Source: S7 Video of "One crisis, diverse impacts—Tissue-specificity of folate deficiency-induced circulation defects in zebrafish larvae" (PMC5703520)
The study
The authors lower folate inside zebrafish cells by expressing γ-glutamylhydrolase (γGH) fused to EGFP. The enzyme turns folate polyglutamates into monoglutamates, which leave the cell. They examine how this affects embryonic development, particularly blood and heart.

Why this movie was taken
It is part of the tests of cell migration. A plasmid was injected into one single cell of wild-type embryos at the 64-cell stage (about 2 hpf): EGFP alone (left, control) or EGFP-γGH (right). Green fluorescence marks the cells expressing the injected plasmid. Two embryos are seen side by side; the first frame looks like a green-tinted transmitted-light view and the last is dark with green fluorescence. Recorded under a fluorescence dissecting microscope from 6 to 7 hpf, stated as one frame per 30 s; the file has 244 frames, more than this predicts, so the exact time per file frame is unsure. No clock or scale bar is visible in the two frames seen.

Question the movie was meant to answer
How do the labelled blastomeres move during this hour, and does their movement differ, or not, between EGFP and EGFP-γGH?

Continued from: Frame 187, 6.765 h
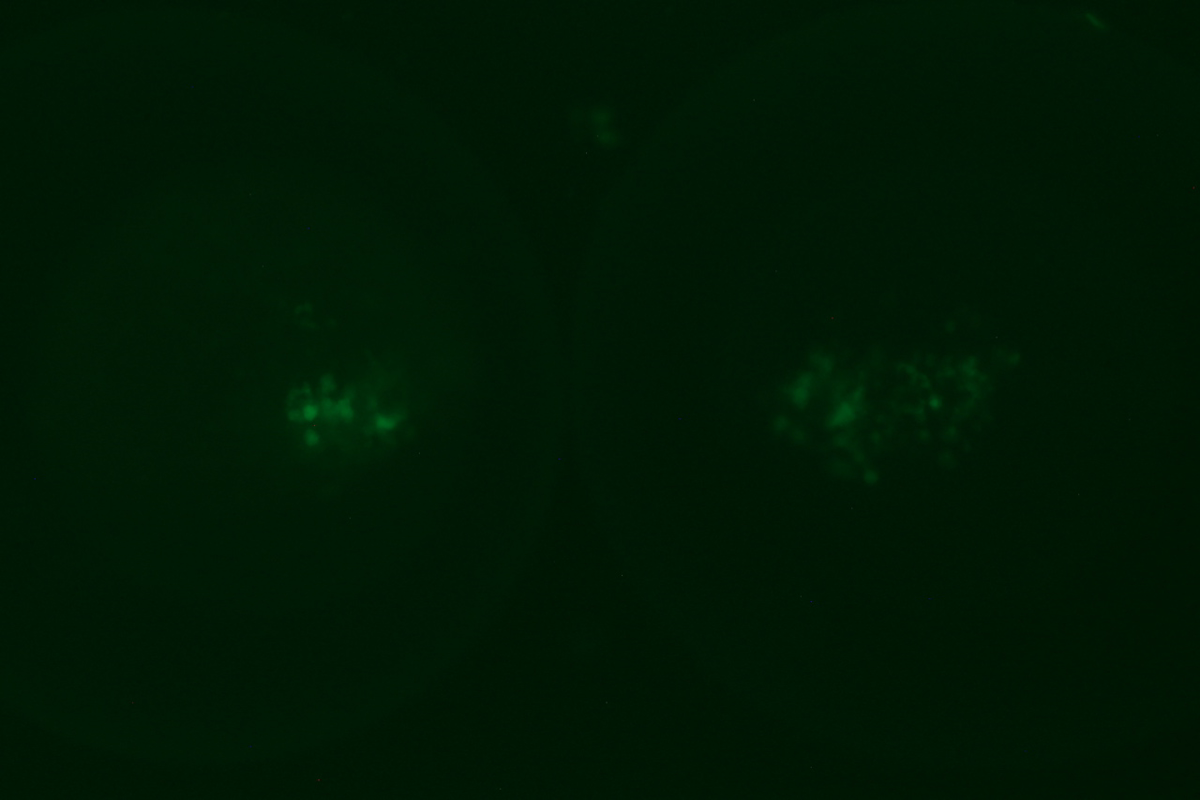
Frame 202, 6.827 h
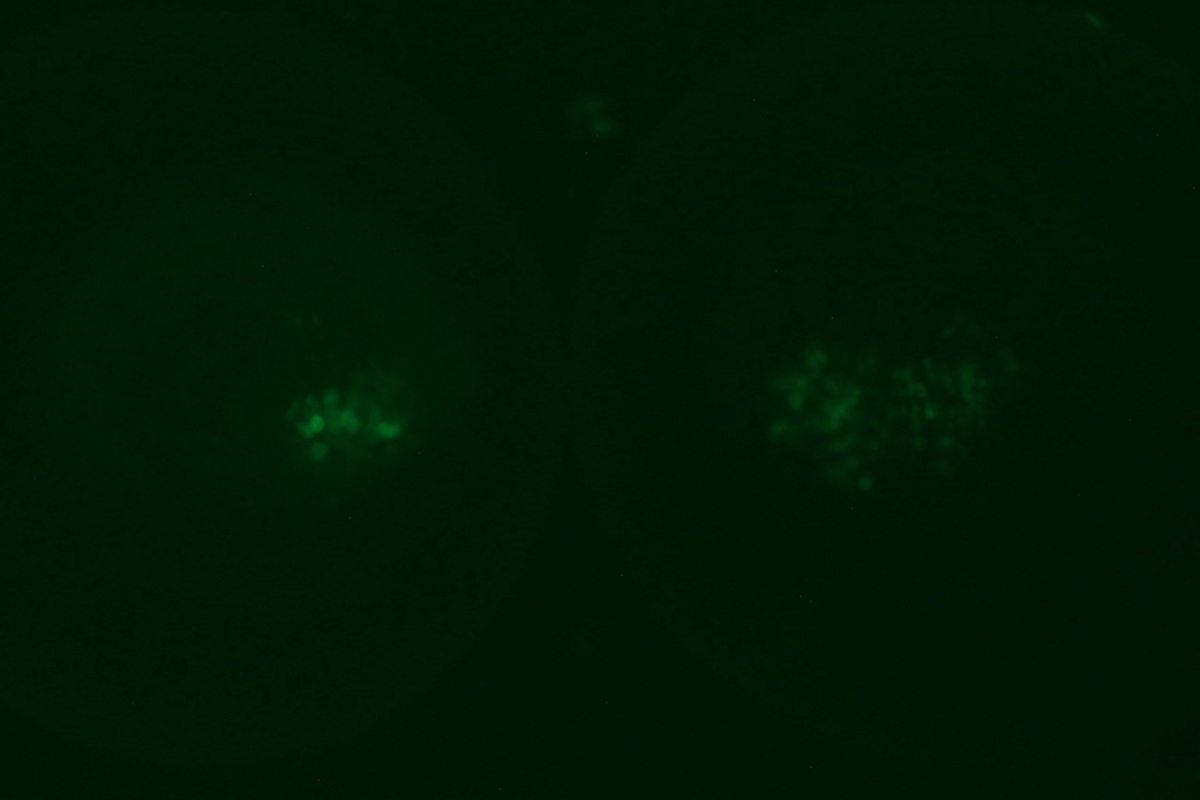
Both clones are still being carried vegetally with the blastoderm, each with its own sideways drift. The EGFP core and the cell below it advance about 16-18 µm and the side group about 10 µm, so the core comes almost level with the side group while the faint animal cells lag. The leading EGFP-γGH cell moves about 9 µm and the brightest far-group cell about 15 µm. As before, γGH cells fall within the range of speeds seen inside the control clone, which gives no support for a migration defect.

The γGH clone's flank cells no longer move clearly apart, so its widening has nearly paused. Its elongated patch loosens into more discrete spots, and the far group stays finely scattered among gaps, probably filled by wild-type cells, although dimming and focus contribute.

The two clones drift sideways toward each other, so stage movement cannot explain it. In the control embryo the clone drifts sideways several times faster than dimly labelled cells nearer the animal pole or across the cap from it, and in the γGH embryo the nearer group drifts faster than the far one. A rigid roll would move all of these almost alike, so it cannot be the whole cause; uneven cell movement such as convergence is probable, with some rolling still possible. Neither clone narrows, so convergence remains unproven.

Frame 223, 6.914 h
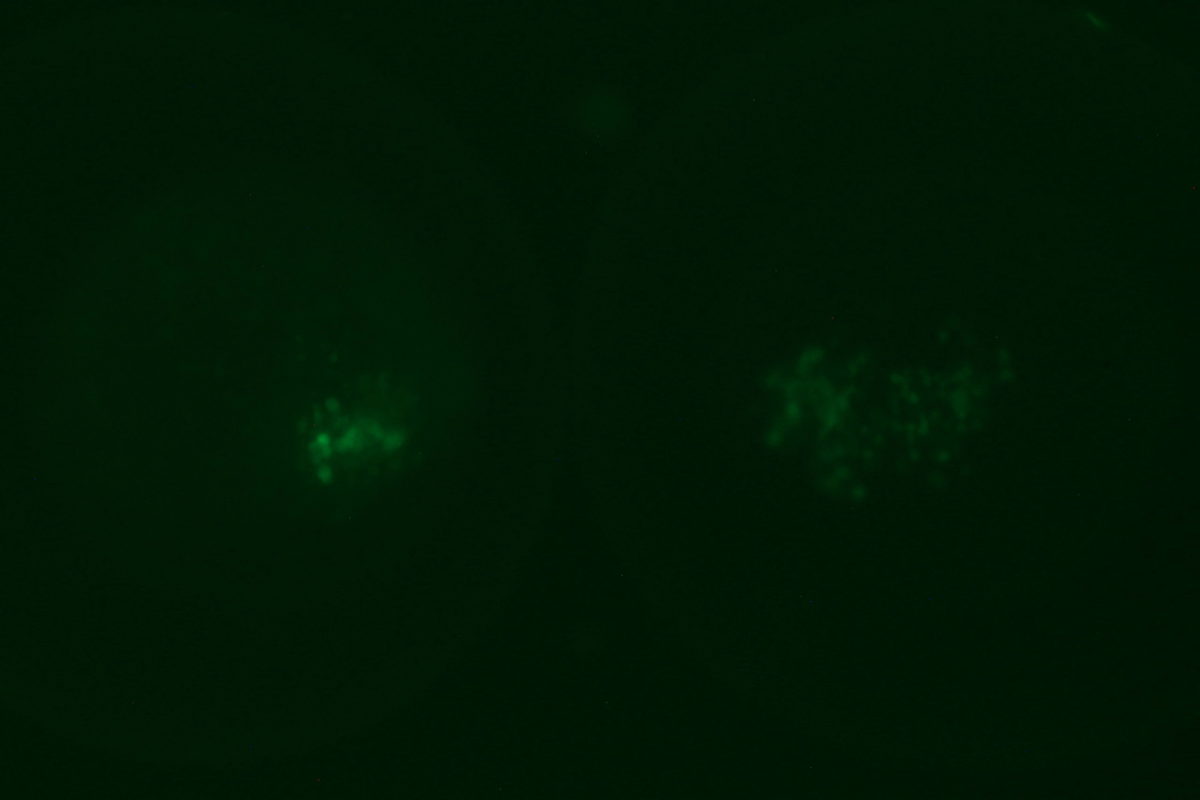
Epiboly continues in both embryos, but the EGFP core is now stretching along the animal-vegetal direction. Its brightest cell advances about 25 µm and the cell vegetal to it about 35 µm, so the spacing within this pair opens by about 10 µm. The brightest cell draws level with the side group, which covers about 16 µm, while its partner is already well ahead. Core cells on the animal side lag, opening a gap behind the pair. The pair probably crawls actively or lies in a faster-moving layer, though curvature and rolling could exaggerate its lead.

The leading EGFP-γGH cell advances about 15 µm, matching the control side group, and far-group cells about 20 µm, with the brightest of them close to the brightest EGFP cell. Folate-depleted cells therefore remain mobile; only the control's leading cell clearly outpaces them here. No labelled group turns back toward the animal pole, so I see no evidence of internalized cells migrating that way.

The faint animal EGFP cells are spread into several separate spots, and γGH patches partly blend, but a focus shift that also blurs extra-embryonic debris makes both changes uncertain. The clones still drift toward each other without clear narrowing.

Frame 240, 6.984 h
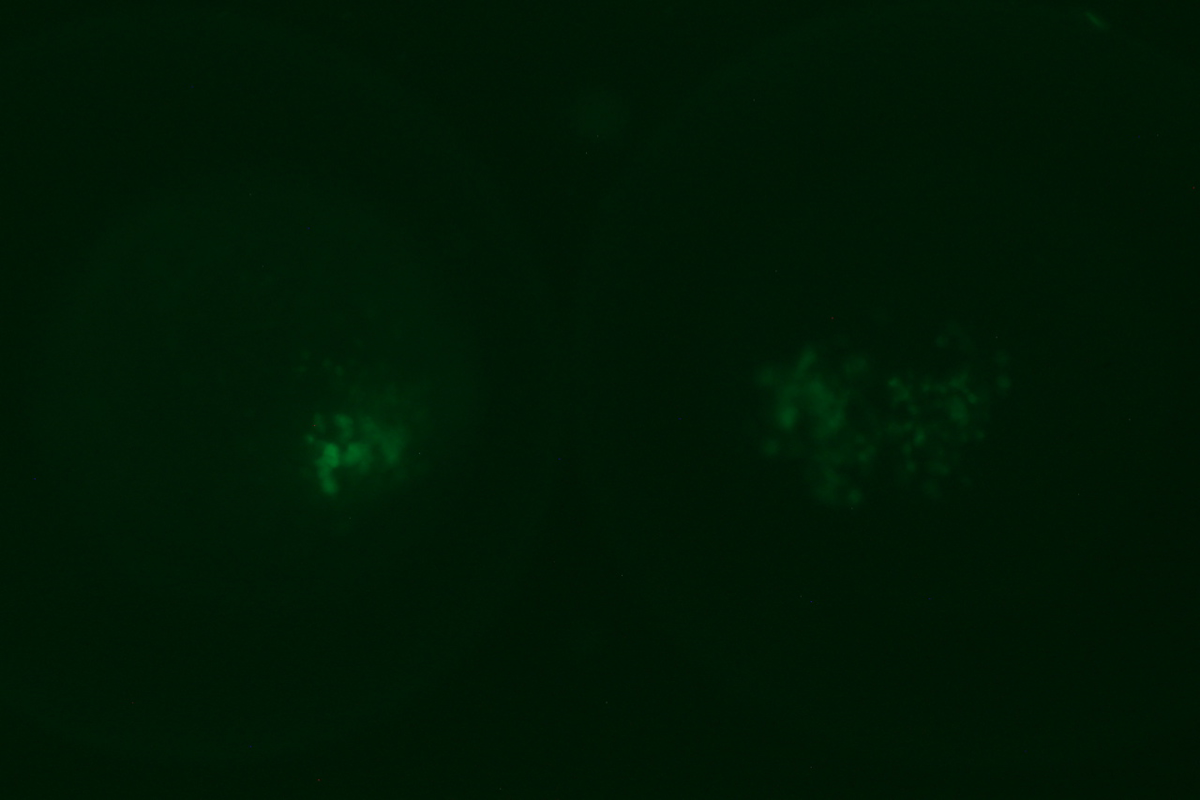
Epiboly still carries both clones vegetally, but the EGFP core has stopped stretching and is slightly compacting. Its animal-side cells advance about 25 µm while the brightest cell and the cell at its leading end cover 15-20 µm, so the gap noted last time partly closes. The pair's lead was therefore probably a temporary difference in crawling speed, not a lasting split of the clone. The side group advances roughly 10-18 µm and blurs, perhaps as it moves deeper or out of focus. The faint animal cells remain a loose set of separate spots.

The leading EGFP-γGH cell advances roughly 6-10 µm, and the flank nearest the control about 10-15 µm with a sideways shift, while far-group cells cover 12-15 µm. The far group thus keeps pace with the control side group and comes close to the leading EGFP cell; the γGH cell at the clone's vegetal edge is the slow one. Both γGH groups keep their positions relative to each other and remain scattered, so folate-depleted cells have neither stopped nor clumped by the end of the sequence. With one embryo each, a modest slowing cannot be excluded.

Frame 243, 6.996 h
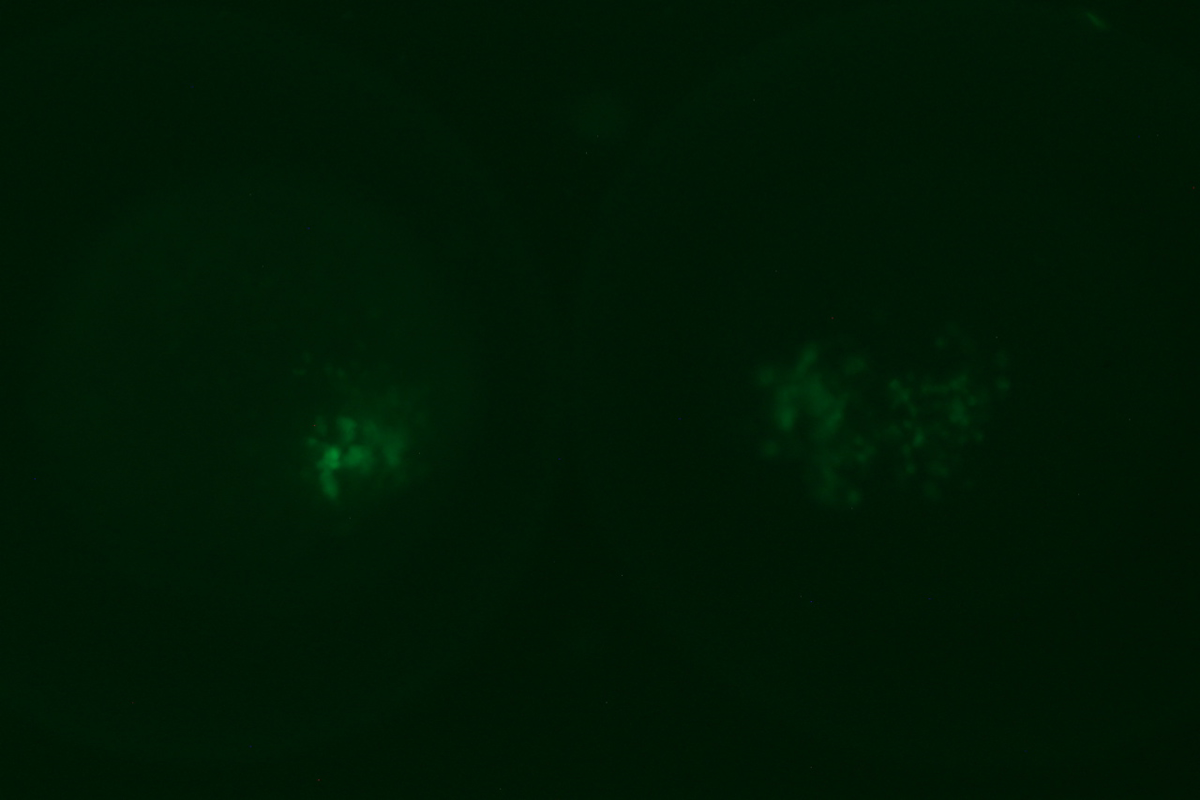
Neither clone visibly rearranges in these last 45 s or so. The EGFP core may edge a few micrometres farther vegetally, but this is near the resolution limit. The EGFP-γGH cells keep their two scattered groups and the gap between them. At the earlier rate of about 2 µm/min, most cells should move less than 2 µm, so this stillness does not mean that migration has stopped. Slight dimming in both clones is within flicker and does not show lost expression.

Over the sequence, both clones travelled vegetally with epiboly while their cells changed spacing, probably through crawling and intercalation among wild-type neighbours. The far γGH group kept about the same pace as the control side group; the leading γGH cell was slower, and the EGFP core was the fastest, pulling ahead mainly in the second half. Total fluorescence about doubled in the control and tripled in γGH, so the enzyme was probably still building up and folate may not have been low for long. The movie therefore shows no arrest of γGH cells, but with one embryo each it cannot exclude modest slowing. Nor can it separate active crawling from passive transport, or show how far folate actually fell.

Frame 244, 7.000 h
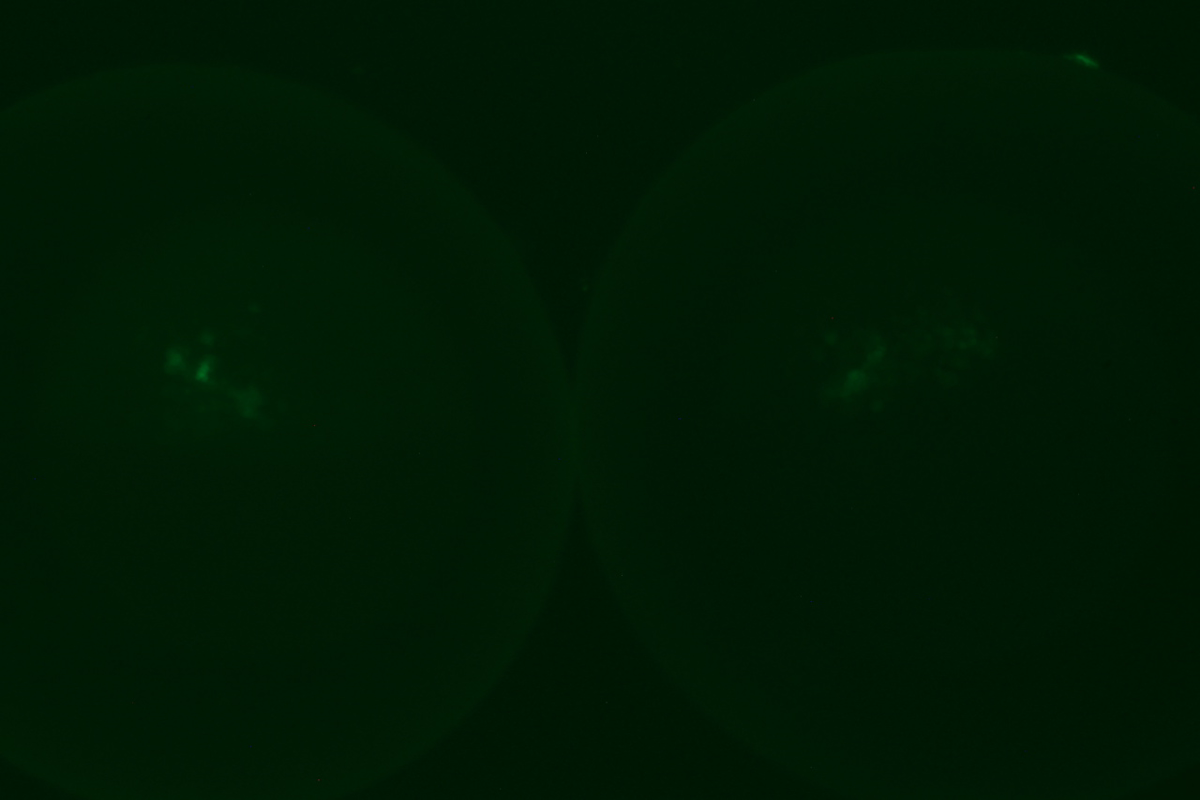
The cells cannot have made this last change. Relative to its embryo, the control EGFP core would have to jump nearly 200 µm toward the animal pole and as far again sideways within one frame, a hundred times or more any speed seen earlier, and both chorions are displaced by about 70 µm at the same moment. Both clones return to compact, dim layouts. These resemble the first fluorescence image best and later ones less and less, so this is almost certainly an early image placed out of sequence. It shows no retreat, cell death or loss of expression.

It matches no image in the sequence exactly. Allowing for each embryo's displacement, the control clone lies about 100 µm to the side of where it first appeared, and the γGH clone about 55 µm nearer the animal pole. The image was probably taken before the sequence began, after which the embryos turned or were repositioned. It therefore cannot serve as a start point for measuring travel, although it does show how compact and faint both clones were early on. The abrupt change also shows that embryos in intact chorions can lie at different angles, which is why a small amount of rolling during the sequence cannot be ruled out from cell positions alone.

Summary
In each zebrafish embryo, labelled cells form a mosaic clone within a blastoderm spreading over the yolk. At 6.000 h both caps reach about the yolk equator, so the stages look matched. From 6.004 h, EGFP and EGFP-γGH mark scattered cells whose dark gaps presumably contain wild-type neighbours. From 6.136 to 6.914 h both clones move vegetally, as expected in epiboly (distances assume a 1.1 mm chorion). The EGFP core advances roughly 170 µm and its side group about 135 µm; far-group EGFP-γGH cells advance about 125 µm and the leading γGH cell about 100 µm. Cells also change spacing: the EGFP core catches up with its side group (6.765-6.914 h), while the γGH patch opens into a loop (6.646 h) and then breaks up. Crawling and intercalation probably explain this, with focus contributing. Total fluorescence about doubles in the control clone and triples in the γGH clone while the background dims, so protein is probably accumulating, with more cells coming into view. The 7.000 h image is out of sequence, probably from before the series, with both embryos displaced and turned.

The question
Partly. Both clones move vegetally and rearrange, and γGH cells neither stop nor clump (compare 6.136, 6.646 and 6.914 h). In the first minutes (to 6.136 h) γGH cells keep up with the control or slightly exceed it. Over the run, the far γGH group covers nearly the same distance as the control side group. Two things differ: the EGFP core speeds up in the second half, and the leading γGH cell, which starts at the margin, is slower. Comparing the core with that cell alone exaggerates the difference, because they start at different latitudes. With one embryo each, curvature and possible rolling, no difference can be assigned to γGH. The rising EGFP-γGH signal suggests that enzyme was still building up, so depletion may be recent. The movie excludes arrest, but not modest slowing or passive carriage by wild-type neighbours.

The clock also matters. If the leading γGH cell stays near the margin, coverage rises from about 56% to 75%. Wild-type embryos reach 75% epiboly at 8 hpf at 28.5°C (PMC2783034), and 244 frames at 30 s last two hours, so the true speeds may be about half those quoted.

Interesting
1. The γGH clone widens from about 265 to 350 µm (6.136-6.914 h), and two individually followed flank cells also separate, while the control clone keeps its width and closes its internal gap. The γGH near group drifts sideways and the far group hardly does. Different dorsoventral positions, and hence convergence, or altered adhesion could explain it. Confidence: moderate to high in the widening, low in a γGH cause. Test: matched clones mapped against a dorsal marker such as *gsc*, with non-functional γGH, which has been used as a transgenic control (PMC6718381).

2. The γGH clone keeps two textures: a far group of small separate spots and a nearer group of blended patches (6.646 h). They may lie in different layers or at different depths. Confidence: low to moderate. Test: light-sheet imaging with membrane and nuclear markers, then fate mapping.

3. The EGFP clone drifts sideways as it advances, several times faster than dim cells nearer the animal pole or across the cap. Rigid rolling would move them almost alike, so convergence or another uneven cell movement probably contributes. Confidence: high in the drift, moderate that rolling is not the whole cause. Test: label all nuclei in mounted, dechorionated embryos and subtract neighbour motion, which would also separate active crawling from passive transport.

4. Many dim moving spots are visible across the control cap outside the clone by 6.519 h. They may be weakly labelled cells from a wider mosaic, or autofluorescent ones. Confidence: moderate that they are cells, low in their origin. Test: co-inject a lineage dye and image uninjected siblings.

